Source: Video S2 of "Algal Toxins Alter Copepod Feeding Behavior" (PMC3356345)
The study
The authors film free-swimming wild female copepods, Acartia tonsa, by digital holographic cinematography, without prey or with nutritious, toxic or non-toxic algae, and measure the timing and duration of each type of behaviour.

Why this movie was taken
It is a sample clip of one of the behaviour types the authors used to classify their recordings. Groups of twenty copepods swam in a 30 × 30 × 100 mm container lit by a collimated He-Ne laser (632.8 nm). The single greyscale panel is a reconstructed hologram; there is no stain or fluorescent marker. Holograms were recorded at 250 frames per second (4 ms apart), but the interval between the frames of this clip is not stated. There is no printed clock or scale bar. Two resolutions were used in the study, 19.2 and 4.1 µm per pixel; which applies here, and any rescaling, is not stated. The diet in this clip is not stated either.

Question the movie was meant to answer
What do the copepod's body and appendages do during this behaviour, and do its position and orientation change?

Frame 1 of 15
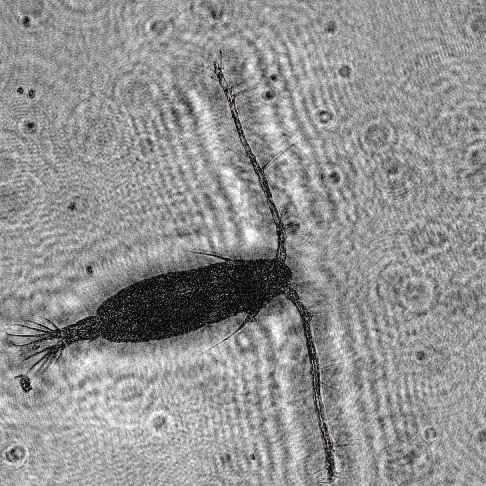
This is a free-swimming female *Acartia tonsa* seen from its dorsal or ventral side, its body absorbing or scattering enough laser light to appear as a near-solid silhouette. The prosome holds the gut, muscle and ovary; behind it, the narrow urosome ends in caudal rami with fanned setae. From the head extend the two antennules, whose fine setae are visible along the shafts. In copepods these setae include mechanosensors and chemosensors that detect water disturbance, prey and predators.

*Acartia* is known to alternate between sinking with its sensors deployed and beating its cephalic appendages, chiefly the second antennae and mouthparts, to draw in water and food. Stronger jumps use the swimming legs, with the antennules folded back along the body. The study asks how prey quality or toxicity shifts the time given to such behaviours; this clip should show which parts move in one of them, and whether the body travels or turns.

At this moment the animal holds both antennules spread wide, a listening posture that argues against the power phase of a jump. Slender setae sweep backward from both sides of the head region, probably from the second antennae. A single frame cannot tell whether they are beating or resting. The small surrounding particles may include algae, but the diet is unknown.

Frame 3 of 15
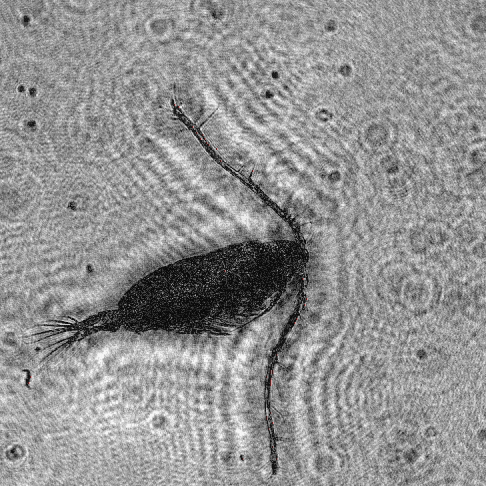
The copepod breaks out of its sensing posture and starts what looks like a jump: both antennules sweep back toward the body while the animal advances head-first by about a tenth of its prosome length. Free particles hardly move, apart from one near the tip of the more ventral antennule that shifts tailward, so this is self-propulsion, not drift. The antennules are already bending when the body has moved only slightly, and the travel then grows. Their bases lead and the outer shafts trail, especially in the more ventral antennule, as expected when basal muscles pull a flexible limb against water drag. Folding them probably reduces drag for the thrust to come.

The body also rolls about its long axis: the antennal setae on one flank disappear, while setose ventral limbs, probably mouthparts and folded swimming legs, emerge along the other, giving an oblique side view. Its heading barely changes. Uneven limb strokes could produce the roll.

In copepod jumps, the swimming legs usually supply most of the thrust, but no leg stroke is visible yet, so the antennules, or a stroke of the second antennae, could have begun this movement.

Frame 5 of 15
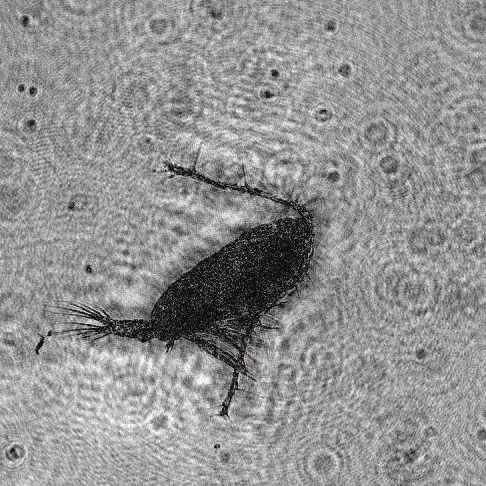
The copepod now adds its swimming legs to the jump and turns as it goes. A setose bundle that lay folded forward under the prosome swings down from a hinge near its rear end, slightly at first and then widely, until it stands nearly perpendicular to the body. That hinge fits the rearmost swimming legs. In copepods the thoracic legs are known to stroke one after another during the power stroke (PMC3480368), and this looks like the opening of such a sequence, with the rear pair leading; the legs have not yet swept back.

The head pitches dorsally by roughly 15°, mostly in the later half of the interval, with only modest forward travel. Backward push on water beneath the body would produce this torque, though antennule drag may contribute. The urosome bends dorsally to about 30° from the prosome axis, perhaps as active steering or simply through drag.

Both antennules fold further. A particle near the ventral one's tip shifts backward while distant particles stay put, so the disturbance is local. A strand of debris keeps close to the caudal setae as they move, so it may be attached rather than carried by the water.

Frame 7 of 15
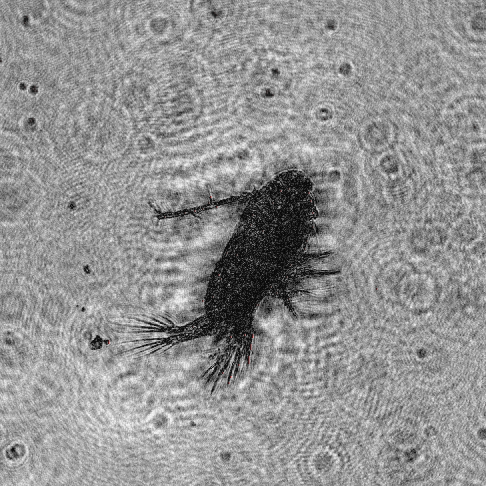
The copepod's swimming legs stroke in sequence from rear to front, and this drives its sharpest turn so far. The rear bundle passes through perpendicular to the prosome, then sweeps backward beneath the urosome, ending as a broad fan with spread setae, which probably make the legs act as paddles. Other setose limbs, based farther forward along the middle of the prosome, first point forward and at the end still stand out ventrally. Their position fits anterior swimming legs that have not yet swept back, although the foremost could be feeding limbs.

The prosome pitches dorsally by about another 25° as the rear legs sweep through, which supports the torque explanation. The rear swings ventrally while the head rises, and most of the forward travel comes late in the interval. The silhouette also shortens by about a tenth, so the body probably tilts out of the plane. The urosome flexes dorsally to about 70°, then swings halfway back, perhaps adding thrust or balancing the turn.

The dorsal antennule folds further. The ventral one lies along the underside; only a short rod, probably its outer shaft, still shows among the limbs. The debris is drawn along behind the tail, but a free particle just dorsal to it barely moves, so the debris is more likely attached than carried in a wake.

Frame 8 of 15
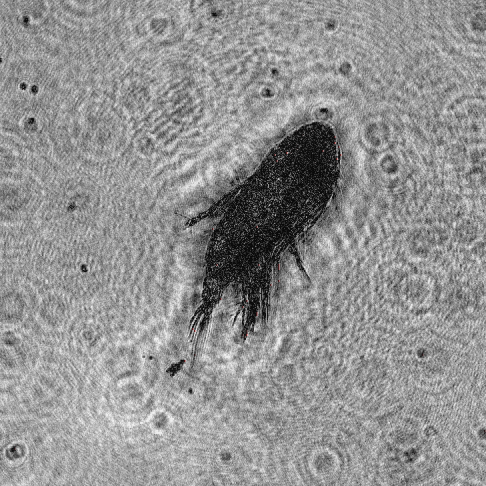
The copepod turns its stroke into forward travel: the prosome advances by roughly a fifth of its length, its largest single step so far, while the dorsal pitching stops and even reverses slightly. The limbs that stood out ventrally are now swept back, and the swimming legs trail together as a setose bundle beside the urosome. This favours those limbs being anterior legs that stroke after the rear ones, so the surge coincides with their power stroke; feeding limbs folding against the body could account for some of them.

The urosome, previously cocked dorsally, whips ventrally by some 50° relative to the prosome and ends slightly past its line. This suggests the dorsal bend was partly a preparatory cocking, and that the return stroke adds thrust and a ventral torque that checks the turn.

The dorsal antennule lies almost along the dorsal flank, and the ventral one runs along the underside with a straight rod, probably its outer shaft, still projecting. The folded antennules make the animal more streamlined.

The debris beside the tail swings ventrally with the caudal setae, staying close to their tips, while free particles hardly move. It is therefore probably attached to the setae, and its motion does not show how much water the urosome moves.

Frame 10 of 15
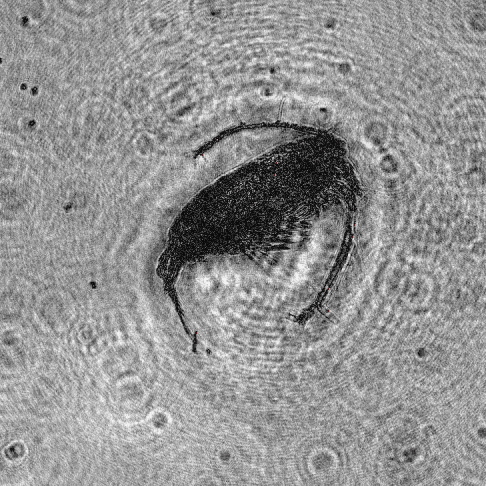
The copepod ends its power stroke and resets for sensing or another stroke. Forward travel stops and the body begins to slip tailward, while it pitches ventrally by about 20°, mostly in the first half of the interval, and the rear swings dorsally. This undoes part of the earlier turn. The swimming legs, swept back before, first project beneath the prosome as a row of setose limbs, then fold forward against it. This looks like their recovery stroke; moving as one row fits the synchronised leg recovery known in copepods (PMC3480368). It would push water forward and could supply both the ventral torque and the check on forward travel.

Both antennules now spring away from the body, the dorsal one mainly in the second half. Their shafts bow with the tips trailing, as expected when the bases re-extend against drag, returning the sensory setae to undisturbed water.

The urosome bends ventrally, to very roughly 40°, and a narrow strand, probably its bundled caudal setae, points more steeply ventrally, as expected if the setae lag while the rear swings dorsally. The strand ends at the debris, which again fits attachment. A free particle dorsal to the tail now drifts ventrally and headward, suggesting water drawn along behind the animal.

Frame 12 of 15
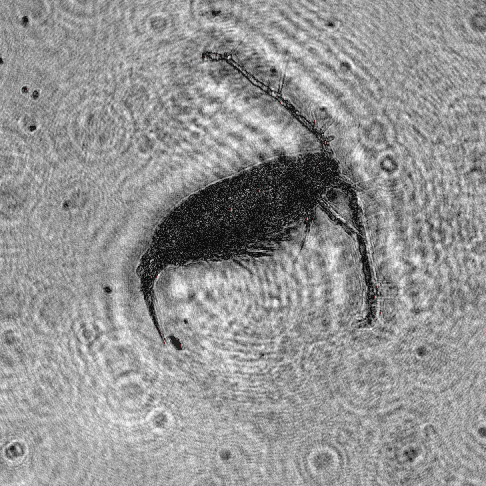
The copepod re-extends its antennules and recoils. Each shaft swings forward from its base, its tip lagging, until they stand roughly 70–80° from the tailward body axis; the dorsal one, nearly flat on the back before, moves farther. Pushing water forward this way, perhaps helped by the last of the leg recovery, probably drives the body tailward: head and rear both retreat by nearly a tenth of prosome length. The ventral pitching continues by about 10°, nearly all in the first half.

The swimming legs lie flatter beneath the prosome, ready to stroke again. A stout limb unfolds from the head beside the ventral antennule, probably a second antenna, while a thinner, probable feeding limb projects behind it. The animal is thus redeploying sensing and perhaps feeding appendages, though no beating is evident.

The urosome remains bent ventrally, but its tip merges with the bundled caudal setae, so the bend is hard to measure. The debris travels tailward with the tips of the setae, as expected if attached, but now looks broader, possibly through rotation. A free particle dorsal to the tail drifts headward while distant ones barely move, so local flow persists.

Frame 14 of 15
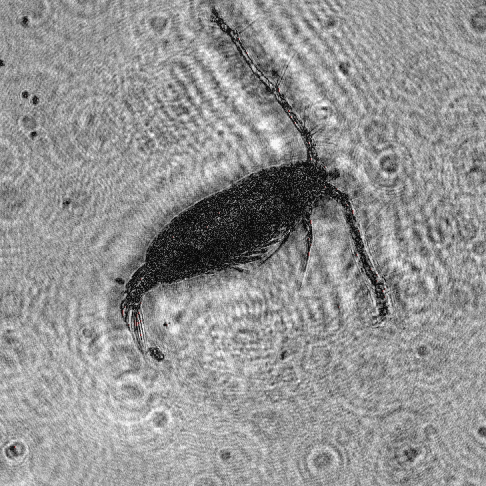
The copepod finishes redeploying its antennules while the recoil slows. The dorsal shaft swings forward by about 15° relative to the body and the ventral one by only a few degrees, and both now stand nearly perpendicular to the body in the spread sensing posture. The head retreats a little further, and the ventral pitching gives way to a slight dorsal return of about 4°. This fits antennule drag driving the recoil and fading as the limbs settle.

The probable second antenna sweeps from pointing forward to pointing ventrally, and the thinner limb behind it folds back along the prosome. Tailward travel would drag them the other way, so the swing is probably muscular. It could begin feeding-type beating, but one sweep cannot show a rhythm. The swimming legs stay folded.

The urosome re-extends, and its caudal setae separate while still trailing ventrally, as bundled setae would when the rear stops swinging. A free particle dorsal to the tail still drifts headward, suggesting residual flow. A speck ventral to the tail moves tailward, but it keeps its place beside the debris and may be attached to it.

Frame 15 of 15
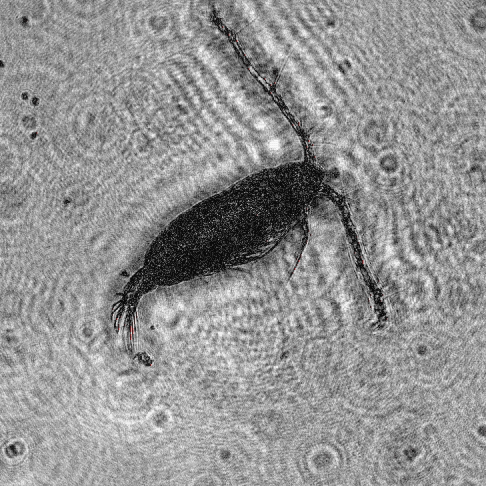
The copepod has almost come to rest after its jump, with its sensors redeployed. The antennules stay spread and shift only slightly, while the head retreats by just a few percent of body length. This fits recoil dying away as limb motion and water drag diminish. The swimming legs remain folded, so no second power stroke follows.

The probable second antenna sweeps about 10–15° further tailward and the thin limb behind it lies closer to the prosome. The sweep runs against the drag expected from recoil, so it is probably muscular, but no return stroke shows feeding-type beating.

The urosome keeps straightening and its caudal setae splay into a fan. The debris follows their tips, as if tethered, and the speck beside it moves with it. The free particle dorsal to the tail still drifts, consistent with a fading wake.

Overall, the clip shows one stroke-and-reset cycle that rolled the animal to side view, with later ventral pitching cancelling much of its dorsal turn.

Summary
The copepod completes what looks like one jump-and-reset cycle. The interval is not stated; at the recording rate, 15 successive holograms would span about 56 ms.

It starts with its antennules spread for sensing (frame 1). By frame 3 they fold, probably reducing drag, and the body rolls toward side view. The rear swimming legs swing down by frame 5 and sweep back by frame 7; limbs farther forward, probably the anterior legs, follow by frame 8. Pushing water backward beneath the body probably produces both the dorsal pitch (about 40–45° by frame 7) and the forward surge, fastest in frames 7–8. The urosome cocks dorsally, to about 70° in frame 6, then whips ventrally, probably adding thrust and checking the turn.

By frame 10 the legs have folded forward together, the antennules begin reopening and the body starts to slip tailward. Antennule drag, with the leg recovery at first, probably drives this recoil (frames 9–14). By frame 15 the animal is nearly still, with its antennules spread. A free particle behind it continues drifting while distant ones barely move, consistent with a fading wake.

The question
The movie answers this partly. Position and orientation clearly change: the animal moves about 60–65% of a prosome length (frames 1–9), then recoils, leaving a net shift of just under half. It pitches dorsally, then ventrally (frames 8–12), ending about 15° from its original heading, and the roll remains. The antennules fold and reopen (frames 1–14), the swimming legs stroke and recover (frames 4–10), and the urosome bends and whips (frames 5–8). This fits a jump better than sinking or feeding: in the authors' feeding-beating clip the limbs move while the body shifts by only about a tenth of its length. In their escape clip the legs stroke at least twice with the antennules kept folded, carrying the animal more than two and a half prosome lengths; here there is one stroke. Leg pairs cannot be counted, feeding limbs are not fully separated from them, out-of-plane travel is hidden, and absolute speed, trigger and diet effects cannot be judged.

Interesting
1. The urosome cocks dorsally (frames 5–6) and whips ventrally, by about 50° in frames 7–8 alone, as the dorsal turn stops. It may act as both steering organ and paddle. I am moderately sure it is active; drag, out-of-plane tilt and bundled setae confuse the angle. Tracking the urosome joints in 3D, with flow measurement, would separate active bending from drag.

2. The animal retreats by roughly a tenth of its body length while its antennules reopen (frames 10–14). Restoring the sensory array may therefore cost some of the distance gained. Copepods past the larval stage are reported to coast forward during leg recovery, with little counterforce, whereas nauplii slip backward (PMC3480368), which makes the antennules the likelier cause here. I am fairly sure of the recoil, less of its cause, because leg recovery overlaps its start. A model using measured limb kinematics, or comparison with animals lacking antennules, could test this.

3. Debris stays near the caudal setae and follows their tips throughout (frames 1–15), even through the urosome's whip, when free particles nearby hardly move. It may be an aggregate or faecal material on a mucous thread, adding drag or enlarging the wake. Tethering is likely; its identity is a guess. Higher-resolution imaging and comparing jumps with and without attached debris would help.

